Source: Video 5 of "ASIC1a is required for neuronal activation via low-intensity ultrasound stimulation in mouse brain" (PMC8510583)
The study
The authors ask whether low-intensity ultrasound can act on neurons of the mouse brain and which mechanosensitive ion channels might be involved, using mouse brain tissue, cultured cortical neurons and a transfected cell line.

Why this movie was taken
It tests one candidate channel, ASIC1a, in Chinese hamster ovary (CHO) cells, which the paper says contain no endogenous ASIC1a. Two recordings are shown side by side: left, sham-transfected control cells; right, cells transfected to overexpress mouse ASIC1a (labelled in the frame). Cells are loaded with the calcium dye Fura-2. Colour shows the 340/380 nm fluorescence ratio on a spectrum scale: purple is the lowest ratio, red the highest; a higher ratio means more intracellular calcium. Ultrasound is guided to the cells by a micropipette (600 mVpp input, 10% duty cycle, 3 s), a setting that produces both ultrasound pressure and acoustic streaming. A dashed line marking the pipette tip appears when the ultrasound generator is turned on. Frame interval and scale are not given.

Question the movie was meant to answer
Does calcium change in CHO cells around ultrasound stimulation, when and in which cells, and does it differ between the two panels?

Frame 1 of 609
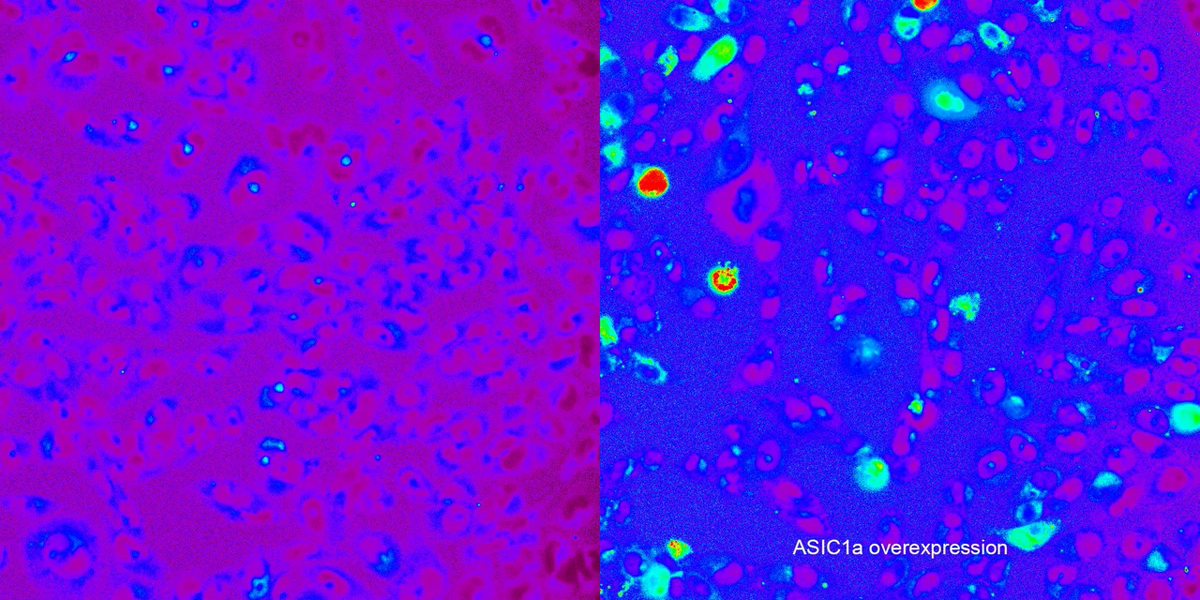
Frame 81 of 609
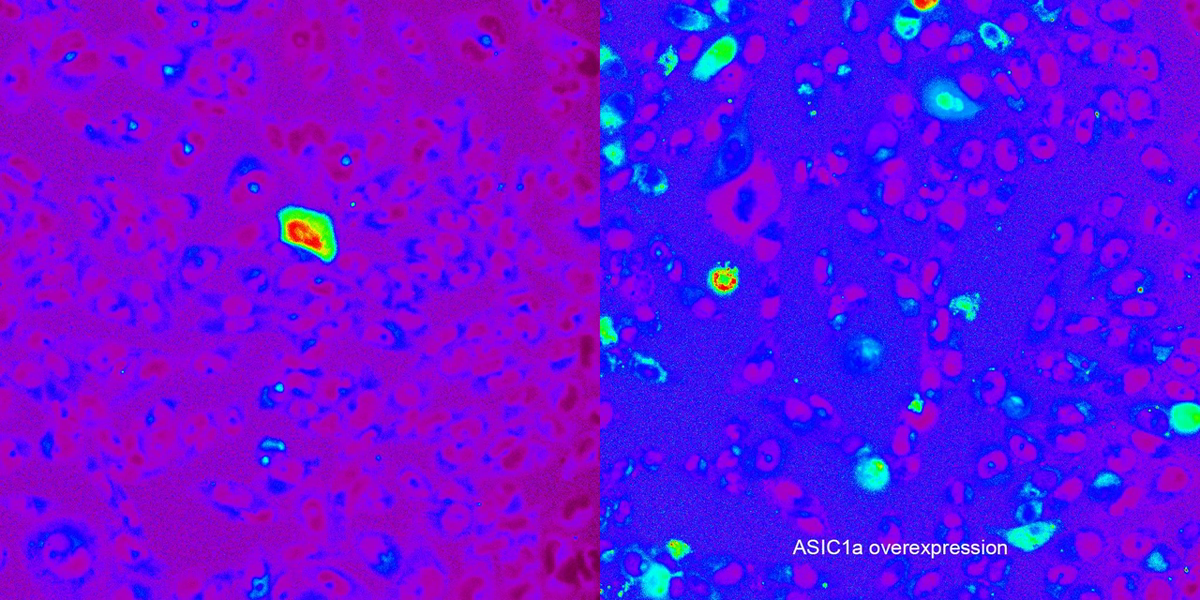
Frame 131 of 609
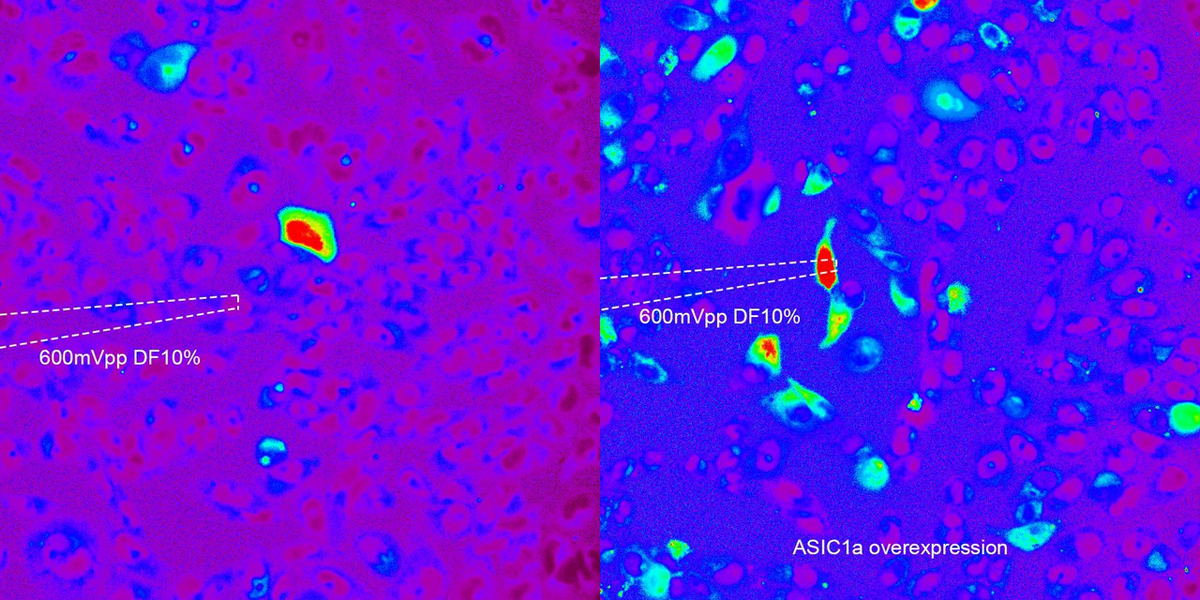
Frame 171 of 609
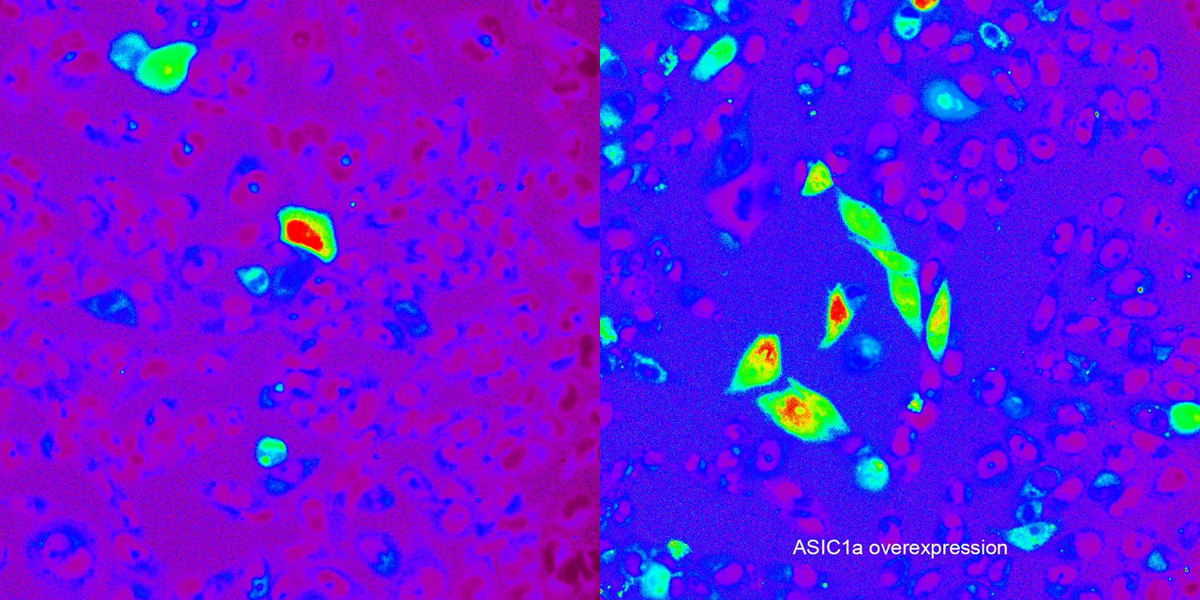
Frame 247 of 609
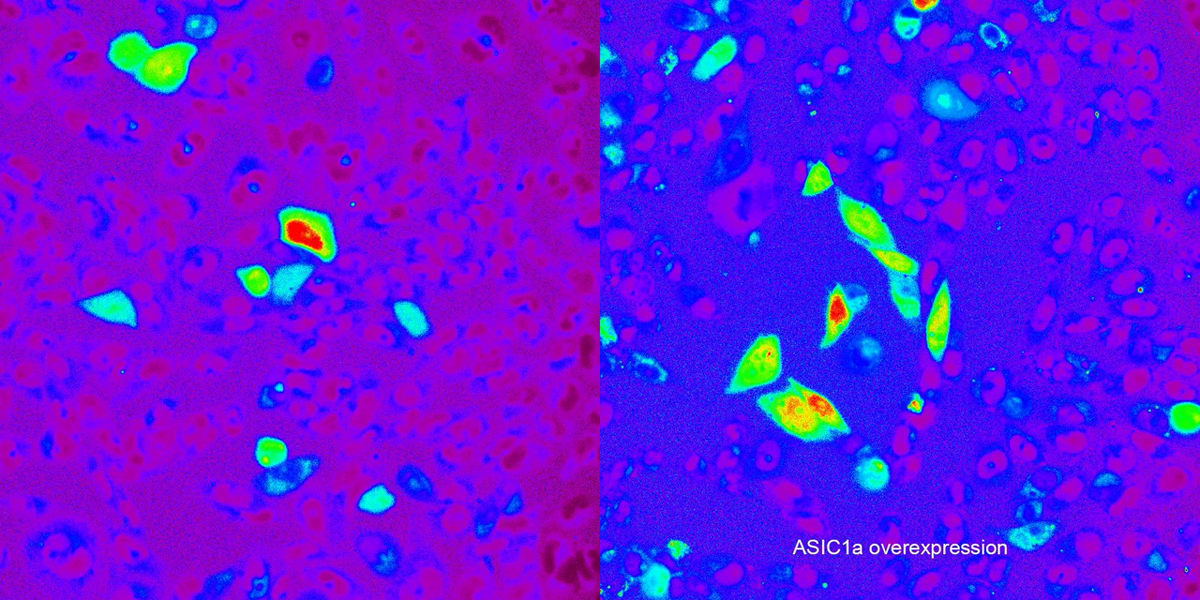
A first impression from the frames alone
Responders fill with calcium from the side facing the pipette and keep rising after ultrasound ends. Frames show previously flat cells turning high in part of the body at 121-138, with the remainder filling by 155-171, after the pipette outline has gone. Known: free calcium normally evens out within one cell quickly, so a lasting polarity implies a local source and strong buffering, or a propagating release. Inference: the stimulus acts on one face of the cell, and stores or store-operated entry then amplify and prolong a brief local entry through a channel that is mainly sodium-selective. A local membrane wound facing the flow would look similar.

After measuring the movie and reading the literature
Calcium crosses most ultrasound-stimulated cells from one end
In one dish of ASIC1a-expressing cells, calcium rose first at one end of 6 of 8 responding cells, most often but not always the end nearer the ultrasound pipette, and crossed each cell over a few seconds while the ultrasound was on and after it stopped.

The experiments that would decide this (reversing the pipette, calcium-free medium, thapsigargin, a wound dye) are not in the movie. What can be measured is the order in which each cell brightens.

When ultrasound starts, cells around the tip in the ASIC1a dish do not brighten all at once. Pictures arrive about once a second. Timing each pixel against its own maximum, 6 of 8 responders have a delay longer than one sample between their early and late thirds (1.2-2.7 s); the other two (0.5 and 0.9 s) are below the resolution. The clearest cell fills over 70 pixels in four seconds. In two cells tested, cytoplasm beyond the nucleus is later still, so this is not only nuclear lag. Thin fringes from cell movement exist but are too narrow to make the fronts.

'Facing the pipette' holds in 6 of 8, or 4 of the 6 resolved cells. One starts at the opposite end and one sideways. Chance is p=0.010 for all eight, but p=0.13 for the five cleaner cells. One region is two overlapping cells.

All eight cell averages peak after the last marked stimulus sample, by 2-8 s. In the clearest cell the starting end had already peaked by then, so the later rise is spread. This limits the claim of amplification.

Local entry followed by spread is the simplest reading, with store release possible. Support for stores is from neurons, is mixed, and was not tested in CHO cells. The premise that calcium evens out quickly is too strong: buffered diffusion can take seconds (established knowledge).

Wounding is the serious rival. The cell under the tip saturates and vanishes, and 6 of 8 responders are still raised at the end; only two clearly return to rest. A signal from the burst cell alone fails, because a cell 132 px away fires three seconds before one at 43 px.

Sham cells fill slowly and mostly uniformly, with one exception in 11, but slowness hides polarity and the absolute lags overlap.

The late rise is already plotted in Fig 4A and its supplement. CHO polarity is not in those figures or the passages I read. The same phenomenon is published for Piezo1 cells under acoustic streaming (PMC7804118), with better timing and controls. What is left is an ordinary new case: another channel, cell line and stimulus shape, in one dish.

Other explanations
1. Local membrane wounding that reseals (25%). For: cell A under the tip goes red by sample 14 and is at background by sample 15 (mean .72 to .17), a round cell disappears at sample 13; saponin traces also surge then drop; 6 of 8 responders are still above rest at the last sample (T1 .27, B .57, D .28, E .23, M .28, G .39 against .12-.15 at rest). Against: C (.12) and F (.15) return to rest with low-ratio pixels again (.30 v .19 and .25 v .27 before), so 2 of 8 clearly kept dye and recovered; PcTx1 suppresses the response. Wound dye: not available.
2. A diffusing signal from burst cell A, e.g. ATP (5% as sole cause). For: responders cluster near the tip. Against: first onset is in the same sample as A's rise, and D's near edge at 132 px lights at sample 13 while E at 43 px lights at 16. A contribution is not excluded.
3. Motion or sequential 340/380 exposure (5%). For: real fringes at on and off. Against: size, persistence and advance after flow stops. Local cell motion was not tracked.
4. Thickness, nuclear lag or cell overlap as the full account (5%). Contributes in D, B and the chain; does not explain C or G cytoplasm order.

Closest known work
PMC7804118 (opened), nearest: Piezo1-transfected HEK293T cells, Fura-2 at 10 Hz, acoustic streaming. Calcium 'mostly initiated at the leading edge of the cell ... facing' the streaming and propagated to the centre at about 3 um/s at high shear; thapsigargin and calcium-free tests used to argue for calcium-induced release; propidium iodide marked porated cells. Same: one-ended start toward the stimulus and a front lasting seconds. Left as new: ASIC1a, CHO, a 3 s stimulus from a point-like tip, and a sham dish beside it; all weaker in time resolution, without wound dye or store tests.
PMC8510583 (source, opened): fast v delayed response and subcellular sites in a neuron.
PMC10221366, PMC7823641, PMC8780975: search hits, not opened; sonoporation leads only. A paper on ultrasound calcium waves in CHO cells with microbubbles that I recalled was not returned by search; it is a lead, and if it exists it reduces what is new.

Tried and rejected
Single radial wave from the tip or burst cell: rejected by onset v distance. Whole-field drift: none in two quiet regions; local motion not tracked. Intermediate file frames: repeats, no information. Nuclear lag as whole cause: rejected in C and G. Sham regions 3, 5, 9: merged cells, not used. Video 4 soma: hot spot seen, but deformation prevents a clean test. Upstream-edge rule: not measured, since flow was not tracked in this movie. Speed: 9-34 px/s from planar fits, not converted as there is no scale.

